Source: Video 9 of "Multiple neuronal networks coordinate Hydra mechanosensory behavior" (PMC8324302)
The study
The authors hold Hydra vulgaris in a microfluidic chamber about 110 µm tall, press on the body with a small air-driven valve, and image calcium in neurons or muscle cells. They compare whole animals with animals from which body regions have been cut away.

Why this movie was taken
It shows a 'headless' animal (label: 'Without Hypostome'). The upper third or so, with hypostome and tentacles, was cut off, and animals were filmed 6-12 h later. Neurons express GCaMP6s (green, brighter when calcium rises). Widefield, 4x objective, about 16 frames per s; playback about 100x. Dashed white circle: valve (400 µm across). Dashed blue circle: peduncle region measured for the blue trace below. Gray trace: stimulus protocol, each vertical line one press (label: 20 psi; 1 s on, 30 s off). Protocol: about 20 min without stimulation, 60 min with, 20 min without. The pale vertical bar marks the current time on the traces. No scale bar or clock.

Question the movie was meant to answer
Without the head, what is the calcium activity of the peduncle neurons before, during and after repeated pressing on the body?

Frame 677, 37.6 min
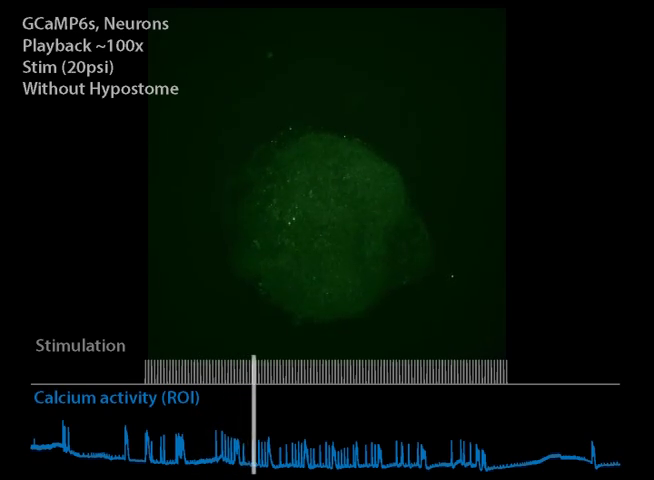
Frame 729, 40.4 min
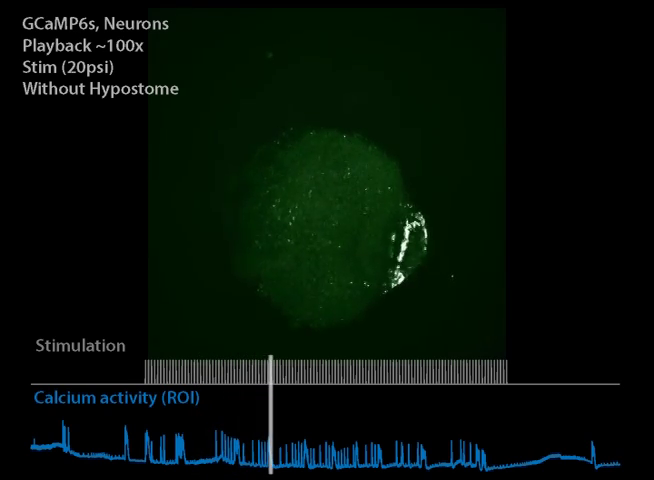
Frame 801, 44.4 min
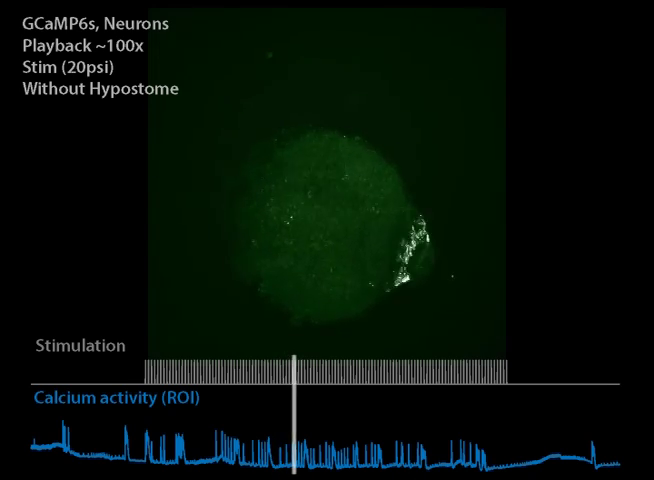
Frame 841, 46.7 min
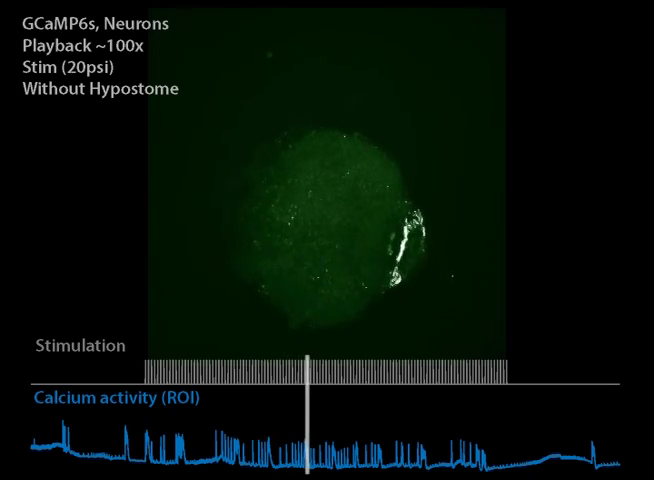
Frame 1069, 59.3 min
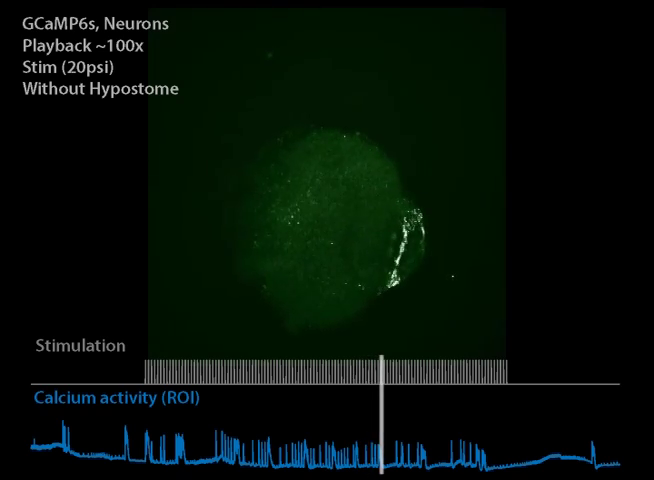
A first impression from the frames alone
Excitability rises slowly, peaks around 50-60 min, then winds down while the press stays constant. Frames, trace and notes: after the first press-associated burst most presses fail, with none answered for about 5 min (26-31 min). From about 31 min volleys follow many presses, and from 67 min long silences return. The notes put stronger bursts near 24.7, 34.7, 40.4, 46.7, 51.3, 55.3, 59.1, 66.4 and 75.8 min, so their intervals shrink from about 10 to about 4 min and then lengthen to 7-9 min. Simple habituation should only decline and a fixed reflex should stay flat. Inference: repeated touch may slowly sensitise the headless net (neuromodulator or ionic build-up) before fatigue or inhibition takes over. Alternatives are a slow spontaneous rhythm, wound recovery 6-12 h after cutting, or changing contact between valve and body.

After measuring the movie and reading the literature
Headless Hydra answers touch mostly mid-session
In one headless Hydra pressed every 31 seconds for an hour, nerve cells in its stalk answered few of the first 23 presses, over half of the next 50 or so, and few of the rest; the cause was not tested.

A Hydra without its head still contracts when pressed, and a ring of peduncle neurons flashes with each contraction. The first reader saw that this animal's answers come and go over the hour.

What is seen: on the printed trace all 119 presses can be placed, and pulses lock to them (R = 0.73). A ±3 s window catches 37 responses; half a cycle away it catches one. The animal answered 3 of 24 presses up to 31 min, 28 of 52 from 31 to 59 min, and 6 of 43 afterwards. An inverted-U term survives shuffling runs of hits and misses (p = 0.006-0.009) and a Markov null (0.002), but a looser score is weaker (0.02-0.04), a scanned block model reaches only 0.06, and every shape was chosen after seeing the data.

The first reader's shape was off. The record looks more like a plateau with abrupt edges than a slow climb to 50-60 min. Strong bursts do draw together and then spread, from 10 to 4 to 9 min.

Loss of contact is unlikely for the late fall: eight presses caught with the valve down, four at 41-46 and four at 70-75 min, dimple the body alike, and 3 of 8 were answered. No press before 41 min was caught, so contact is not excluded for the early low stretch. Body stretch does not predict hits.

What is untested: cause. Against any general rule, 0 of 3 other stimulated movies show the course significantly: whole, bisected, and a second headless animal imaged in muscle (p = 0.85, 0.43, 0.24). I favour a slow drift in this polyp's state (about 45%), but the evidence is thin. Off-press pulses number 0, 2 and 2 in the three blocks, five long bursts in the middle block bring almost no silence, and an unpressed headless animal shows no similar cycle in its bursts (p = 0.89). Press-driven build-up and fatigue (about 22%) and chance clumping (about 20%) remain.

The paper gives one probability per headless animal, shows unpressed headless animals steady over 40 min, and tests habituation only in whole animals, finding none in 2 h. Touch habituation and sensitization in whole Hydra have been reported since 1905. In a few searches I found no time course for headless animals. Scoring hits press by press in the deposited source data would decide whether this is more than one polyp's drift.

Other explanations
Press-driven sensitization, then fatigue or inhibition (about 22%). FOR: low, high, low order; no U in 1 unpressed headless animal; in the headless muscle raster the top animal answers one early press, misses several, then answers nearly all (by eye, row order assumed). AGAINST: step-like edges; second headless movie not significant (p = 0.24); absent in whole and bisected movies; 2 h test negative, whole animals, N = 2.
Chance clumping with shape chosen afterwards (about 20%). FOR: 1 animal, scanned blocks p = 0.06, 0 of 3 other movies significant. AGAINST: quadratic p = 0.002-0.009.
Changing valve contact (about 6%). AGAINST for the late fall: equal dimple in 4 presses at 41-46 and 4 at 70-75 min. NOT excluded for the early low stretch, where 0 presses were caught.
Wound recovery at 6-12 h (about 5%). FOR: could explain the rise. AGAINST: the fall at 59 min.
Bleaching hiding responses (about 2%): pulses remain large to about 77 min.

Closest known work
PMC8324302 (source; opened): nearest. Same animals and press; averages over the session, and rejects habituation and sensitization in whole animals. Left as new: the within-session course in one headless animal.
PMC10770230 (review; opened): reports Wagner 1905 and Rushforth 1963, that whole Hydra habituate to repeated mechanical stimulation, and Wagner's sensitization. Same: response to repeated touch changes with time. Differs: whole animals, decline first, no neural recording, no rise then fall.
PMC7452734 (opened, passages): contraction bursts vary with osmolarity and other conditions; no touch series.
PMC3882753 and PMC11452936 (abstract openings only): peduncle net in spontaneous contraction and in regeneration.

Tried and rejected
Counting responses from kept frames: rejected, since 13.3 s sampling beats against the 31 s press. Body area, length and peduncle extension as the gate: no difference. A silence after every long burst: rejected, 5 of 5 bursts at 34.9-55.4 min are followed by 1.2 min of quiet or less. Spontaneous firing falling with the blocks: too few off-press pulses (0, 2, 2). Smooth hump: blocks fit better. Pulse scoring in whole and bisected animals is approximate because bursts overlap presses (R = 0.39, 0.62), so those nulls are weaker.

